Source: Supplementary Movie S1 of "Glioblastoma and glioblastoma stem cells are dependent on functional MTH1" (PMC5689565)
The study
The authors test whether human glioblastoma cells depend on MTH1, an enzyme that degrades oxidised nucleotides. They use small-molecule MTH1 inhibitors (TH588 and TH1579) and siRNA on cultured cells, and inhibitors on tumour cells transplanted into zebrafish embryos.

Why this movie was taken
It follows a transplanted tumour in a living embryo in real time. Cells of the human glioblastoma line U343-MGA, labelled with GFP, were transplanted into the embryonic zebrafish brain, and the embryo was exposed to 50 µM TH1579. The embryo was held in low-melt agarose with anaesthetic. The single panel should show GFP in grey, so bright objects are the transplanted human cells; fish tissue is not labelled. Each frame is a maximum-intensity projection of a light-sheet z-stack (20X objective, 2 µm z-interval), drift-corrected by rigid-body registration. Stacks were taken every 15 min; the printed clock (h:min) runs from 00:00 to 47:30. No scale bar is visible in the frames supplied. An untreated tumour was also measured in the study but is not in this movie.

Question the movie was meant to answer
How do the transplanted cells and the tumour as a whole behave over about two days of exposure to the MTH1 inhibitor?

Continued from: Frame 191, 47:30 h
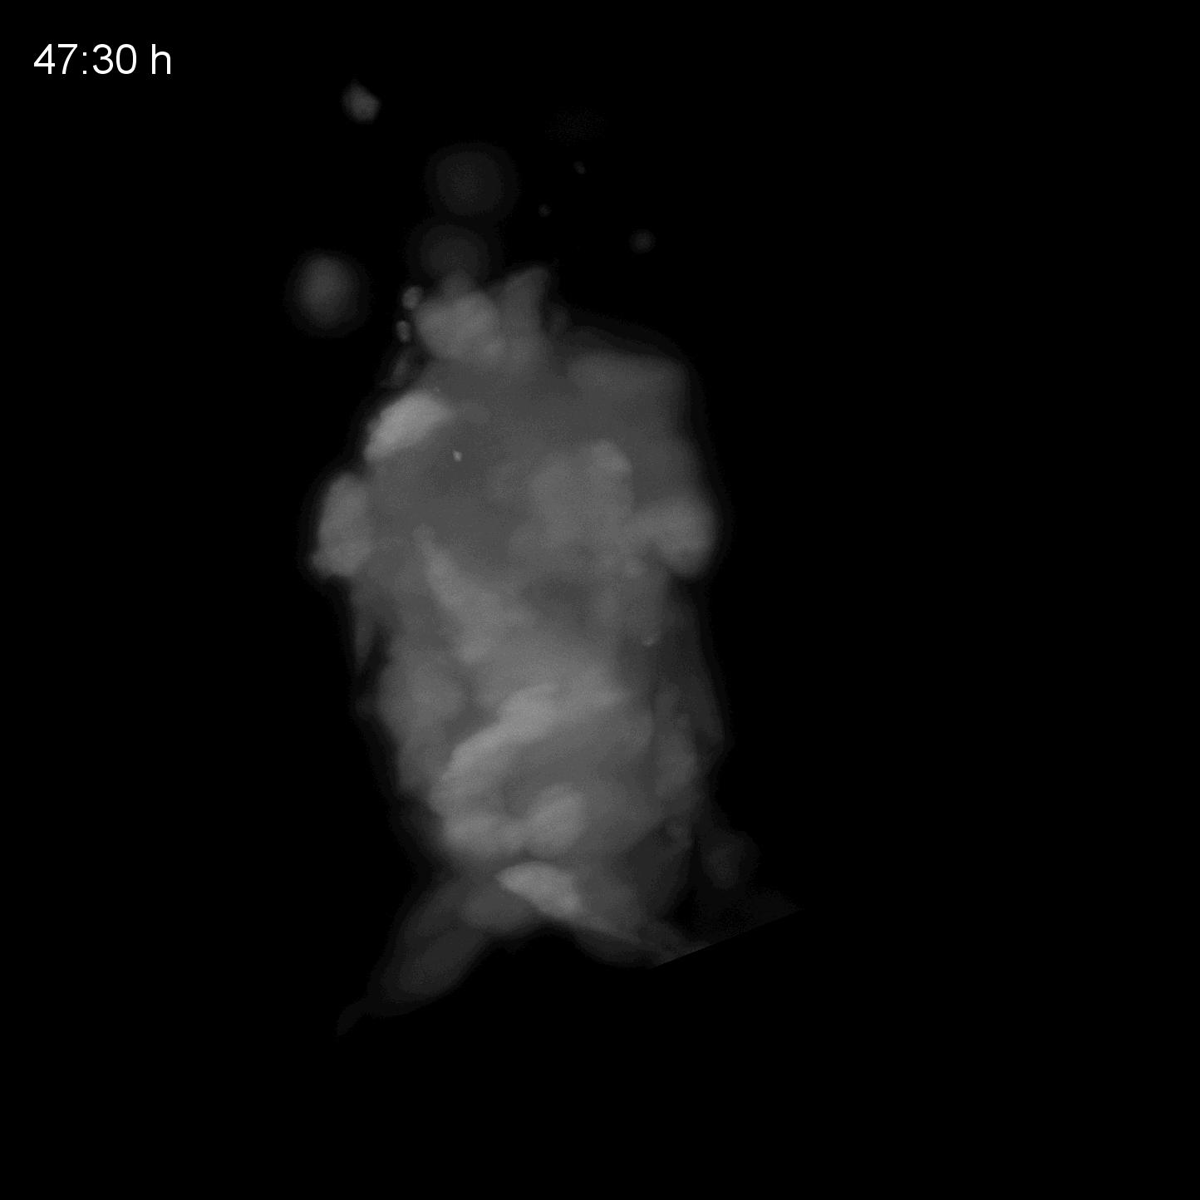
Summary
U343-MGA cells live in the fish brain as a crowded graft, held by contacts with one another and probably with host tissue. Blocking MTH1 should let oxidised nucleotides enter DNA during replication; other work links TH1579 to mitotic arrest (PMC9775511). DNA damage and chromosomes are invisible with GFP alone, but cell shape still shows rounding, division and death.

The graft begins at 00:00 with mostly smooth, intact cells. One cell rounds by 01:15 and divides by 01:30. A mottled central cell scatters by 02:30, a slender body beads by 03:30, and a broad upper cell blebs by 10:45 and is mostly gone by 11:45. Motility continues: one spindle-shaped cell is free at 13:45, a second by 20:30, and lower columns advance through 24:00. Most protrusions then shorten by 33:30, before a lower process re-extends from 33:45.

The brightest mass fragments by 36:30. Its debris gathers into compact bodies by 39:30 and is largely dispersed or cleared by 44:30. Its surviving bright neighbour stays mostly rounded from 38:00, moves inward at about 44:00 and breaks up at 46:30. At 47:30 a substantial tumour remains, with a lower process and several detached round bodies above it.

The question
The movie answers partly. Under 50 µM TH1579, individual cells die asynchronously by apoptosis-like fragmentation (02:30, 10:45, 36:30, 46:30), while neighbours reshape, protrude and leave the mass (13:45, 24:00). Invasion is therefore not abolished, though it could be slowed. The projected outline of the main mass ends within about 1% of its starting area, having dipped by about 9% near 14:00; rotation and the encroaching imaging boundary mean this is not a volume. One cell clearly divides, early, after about 45 minutes as a sphere. Later cells stay round for hours without visible division, as at the lower margin from 13:45 to 17:45, or round and then break up. That contrast would fit a mitotic block developing under the drug, but some rounded cells respread and overlap could hide mitoses. Without the untreated tumour or DNA and damage markers, the movie cannot show that MTH1 inhibition caused the deaths, the scarcity of divisions or any change in migration.

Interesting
First, escaping cells use similar exits: a process leaves the lower margin by 24:45 and meets the detached cell at about 25:00. Vessels, white-matter tracts or a leader's altered matrix could guide them; human glioblastoma lines grafted into mouse brain follow white-matter tracts and, in fewer tumours, vessels (PMC10776844). Confidence is low to moderate; label vessels and axons, track cells in 3D, then ablate leaders or disrupt the candidate track.

Second, fragments at 36:30 become compact bodies by 39:30, then disappear, and a mottled body from the upper margin seems to move into them at 36:45 to 37:15. It may be a phagocyte loaded with GFP debris, yet zebrafish microglia left U87 and U251 glioma cells unengulfed (PMC5124743); dead cells may be treated differently. Confidence is moderate for debris, low for phagocytosis; image labelled phagocytes with an apoptosis reporter, and deplete the phagocytes.

Third, the brightest cells at 13:45 and 24:00 have no equally bright counterparts at 47:30. The whole graft dims alike: both its median and its brightest signal fall to a little under 60% of the start. Bleaching, reduced GFP synthesis or depth therefore explain much of the loss, and selective death of high expressors is not needed, although the deaths at 36:30 and 46:30 do remove bright cells. Track single cells with a second, stable label, in treated and untreated grafts, comparing survival against starting GFP.

